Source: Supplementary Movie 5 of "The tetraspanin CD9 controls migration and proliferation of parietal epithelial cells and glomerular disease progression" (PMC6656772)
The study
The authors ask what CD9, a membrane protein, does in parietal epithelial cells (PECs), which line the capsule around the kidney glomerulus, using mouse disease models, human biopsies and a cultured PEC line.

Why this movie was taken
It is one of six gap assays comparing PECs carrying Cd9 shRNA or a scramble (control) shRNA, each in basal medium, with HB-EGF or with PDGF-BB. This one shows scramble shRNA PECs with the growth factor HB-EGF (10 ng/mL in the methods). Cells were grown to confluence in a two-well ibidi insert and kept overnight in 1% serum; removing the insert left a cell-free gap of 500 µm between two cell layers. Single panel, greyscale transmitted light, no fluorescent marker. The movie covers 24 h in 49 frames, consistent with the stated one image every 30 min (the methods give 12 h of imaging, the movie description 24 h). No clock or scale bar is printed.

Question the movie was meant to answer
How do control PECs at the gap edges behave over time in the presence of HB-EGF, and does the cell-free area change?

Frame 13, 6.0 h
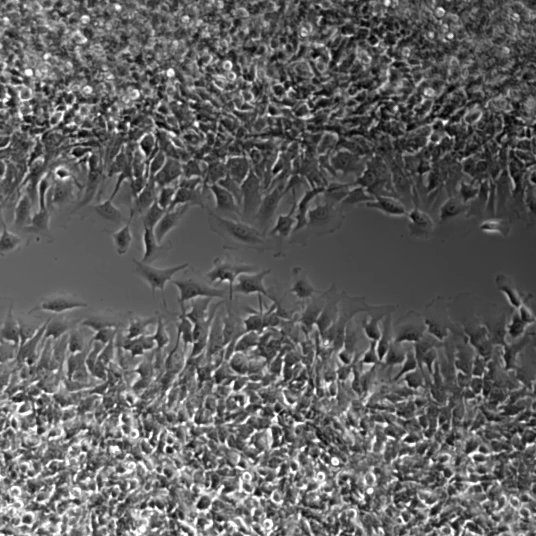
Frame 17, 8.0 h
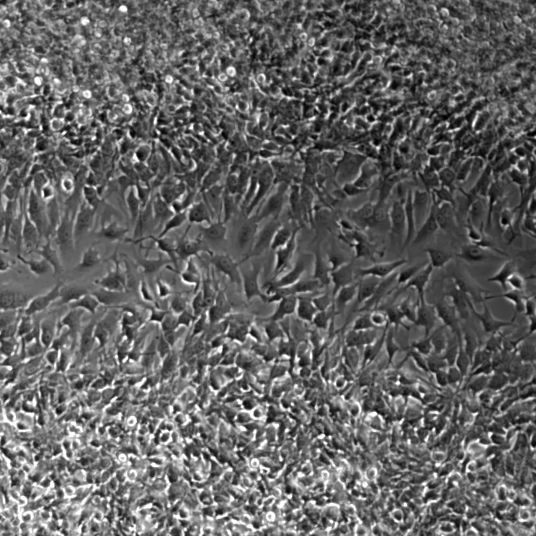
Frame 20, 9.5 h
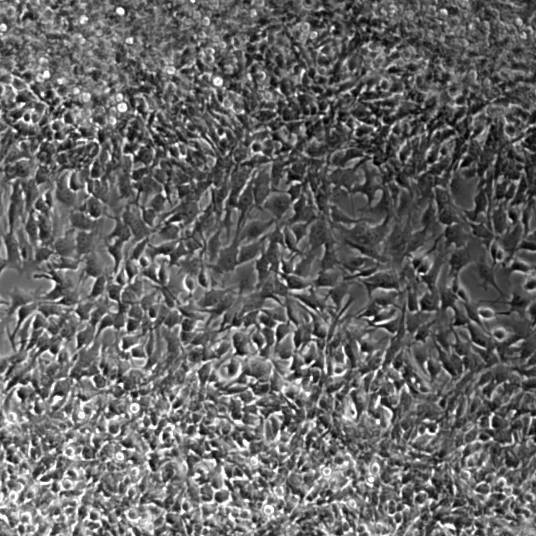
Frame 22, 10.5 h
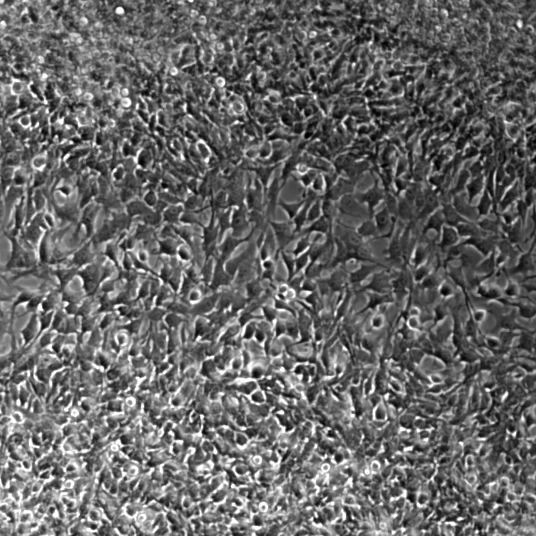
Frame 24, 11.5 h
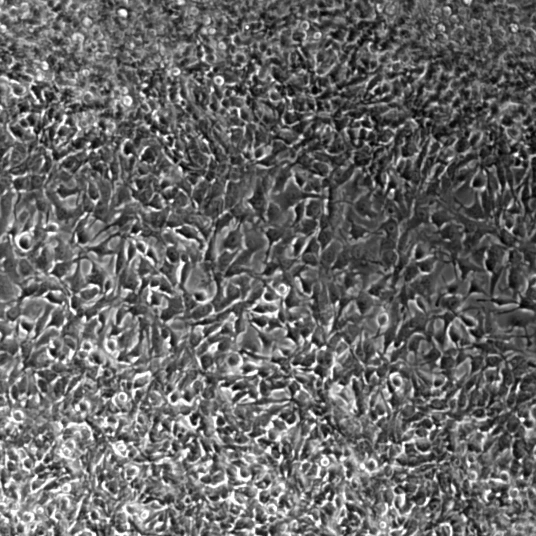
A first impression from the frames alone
The rear sheet may stall while the front scatters, then move again once the cells bridge the gap. A round body riding on the lower sheet can be followed in almost every close-up and acts as an accidental tissue tracer. It moves steadily toward the gap from about 1 to 5 h. It makes little or no progress between about 5 and 6.5 h, when foremost cells break away and the front is fastest. It then moves forward again from about 7 to 11 h, mostly after the gap is nearly covered. A second body deeper in the sheet seems to slip back slightly at about 6-8.5 h and then moves forward again, but its identity is less certain. Inference: scattering may cut the pulling link between front and rear, and the bridging network may restore it, so late rear flow would be pulled by contraction across the closed gap. This adds a mechanical phase that the closure curve alone would miss. Positions were read by eye and only two bodies were followed.

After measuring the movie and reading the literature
Rear cell sheet does not pause during scattering
Two of six bright round bodies followed on the lower cell layer hesitate when the front cells scatter, but the layer beneath them keeps creeping toward the gap, so in this movie the proposed stall and restart of the rear tissue is not seen.

The claim is that packed cells behind the lower border stop at about 5-6.5 h, when front cells scatter, and start again once the gap is bridged. It rests on two round bodies read by eye. Its mechanical part, loss and repair of tension, cannot be tested in a transmitted-light movie. The kinematic part can, and it failed.

The bodies exist, and some hesitate. Of six followed, two (B and C) hardly advance or slip back over 4.5-6.5 h, while four advance. C is the clearest, slipping back about 6 px and later moving forward. A, probably the reader's tracer, lingers by eye from about 4 h, but its track is unreliable among crowded rings. D does the reverse, standing still early and moving during the supposed stall.

The tissue does not stall. Median forward speed is 1.88 px per frame before, 2.03 at 5-6.5 h and 1.09 at 7-11 h, about 7, 8 and 4 µm/h. Of 80 windows, six dip at all and none by more than 0.5 px per frame on both sides. The two rows nearest the border slow modestly at 5-6.5 h, but the two deepest speed up, and all are slower afterwards, so there is no revival to explain.

Because the hesitating bodies are neighbours, I tested their patch separately with bodies B and C masked. It moved at 1.78, 2.23 and 1.13 px per frame in the three periods. Stalls injected into the whole field and into this patch alone were both recovered as near zero. The bodies therefore do not report the sheet: the reader's own refuting condition. Single intervals remain noisy, and motion of a few cells below about 60 µm is unresolved. That the bodies roll or slip is inferred.

None of the five sister movies shows a stall and restart. Two, both Cd9-depleted (basal and HB-EGF), do lose rear flow as the gap narrows from 40 to 10%, but it does not return there. With one movie per condition, this is a side note, not a Cd9 effect.

The paper reports gap area only, and its curve matches the closure by about 8 h found here. The nearest work describes HB-EGF-driven edge and bulk traction; rear following with velocity waves is known. Continuous following that slows as space fills is ordinary. Limits: about 110 µm of rear tissue, 30 min sampling, one movie per condition, no force measurement. The finding should not be pursued.

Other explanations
(1) Sheet-wide stall then restart on bridging (the reader's claim): ~0.02. Against: 0 of 80 windows with a clear dip and a passed positive control; speed after bridging is lower, not revived.
(2) Local stall of the central patch: ~0.04. For: B and C, and A by eye, all hesitate there. Against: masked fine-window flow 2.23 px/frame at 5-6.5 h, with a local control that would have shown it. Motion of a few cells below a 32-px window is not excluded.
(3) Stage drift: excluded as a cause; two-sheet convergence is smooth and bodies disagree.
(4) Backward velocity waves: cannot be resolved with ~110 µm of rear tissue at 30 min.
(5) Front decouples while the rear keeps its own drive: compatible with the row speeds, but force was not measured.

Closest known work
PMC13290391 (opened, passages) is nearest: HB-EGF speeds expanding epithelial monolayers through edge traction and aligned bulk traction. Same: HB-EGF, barrier release, image correlation. Differs: keratinocytes with force measurement; no stall-restart in the passages read. PMC5990758 (opened, passages): rear velocity profiles and backward waves in monolayer strips, advancing cells pulling followers; no opposing sheet. PMC6110746 (abstract only): followers' mechanics select leaders. Left as new: nothing, because the stall-restart is not present.

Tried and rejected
Peak tracking of six bodies (A unreliable after about f12); automatic linking (15 long tracks, noisy); flow by depth, column and single window; drift removal by averaging both sheets; masked fine-window flow in the central and three comparison patches (left patch x80-176 slowed from 2.07 to 1.53 at 5-6.5 h and 1.03 later: a decline, no restart); whole-field and local synthetic stalls; flow timed by gap stage in all six movies. Checks gave no output and a check failed; replaced by a check.

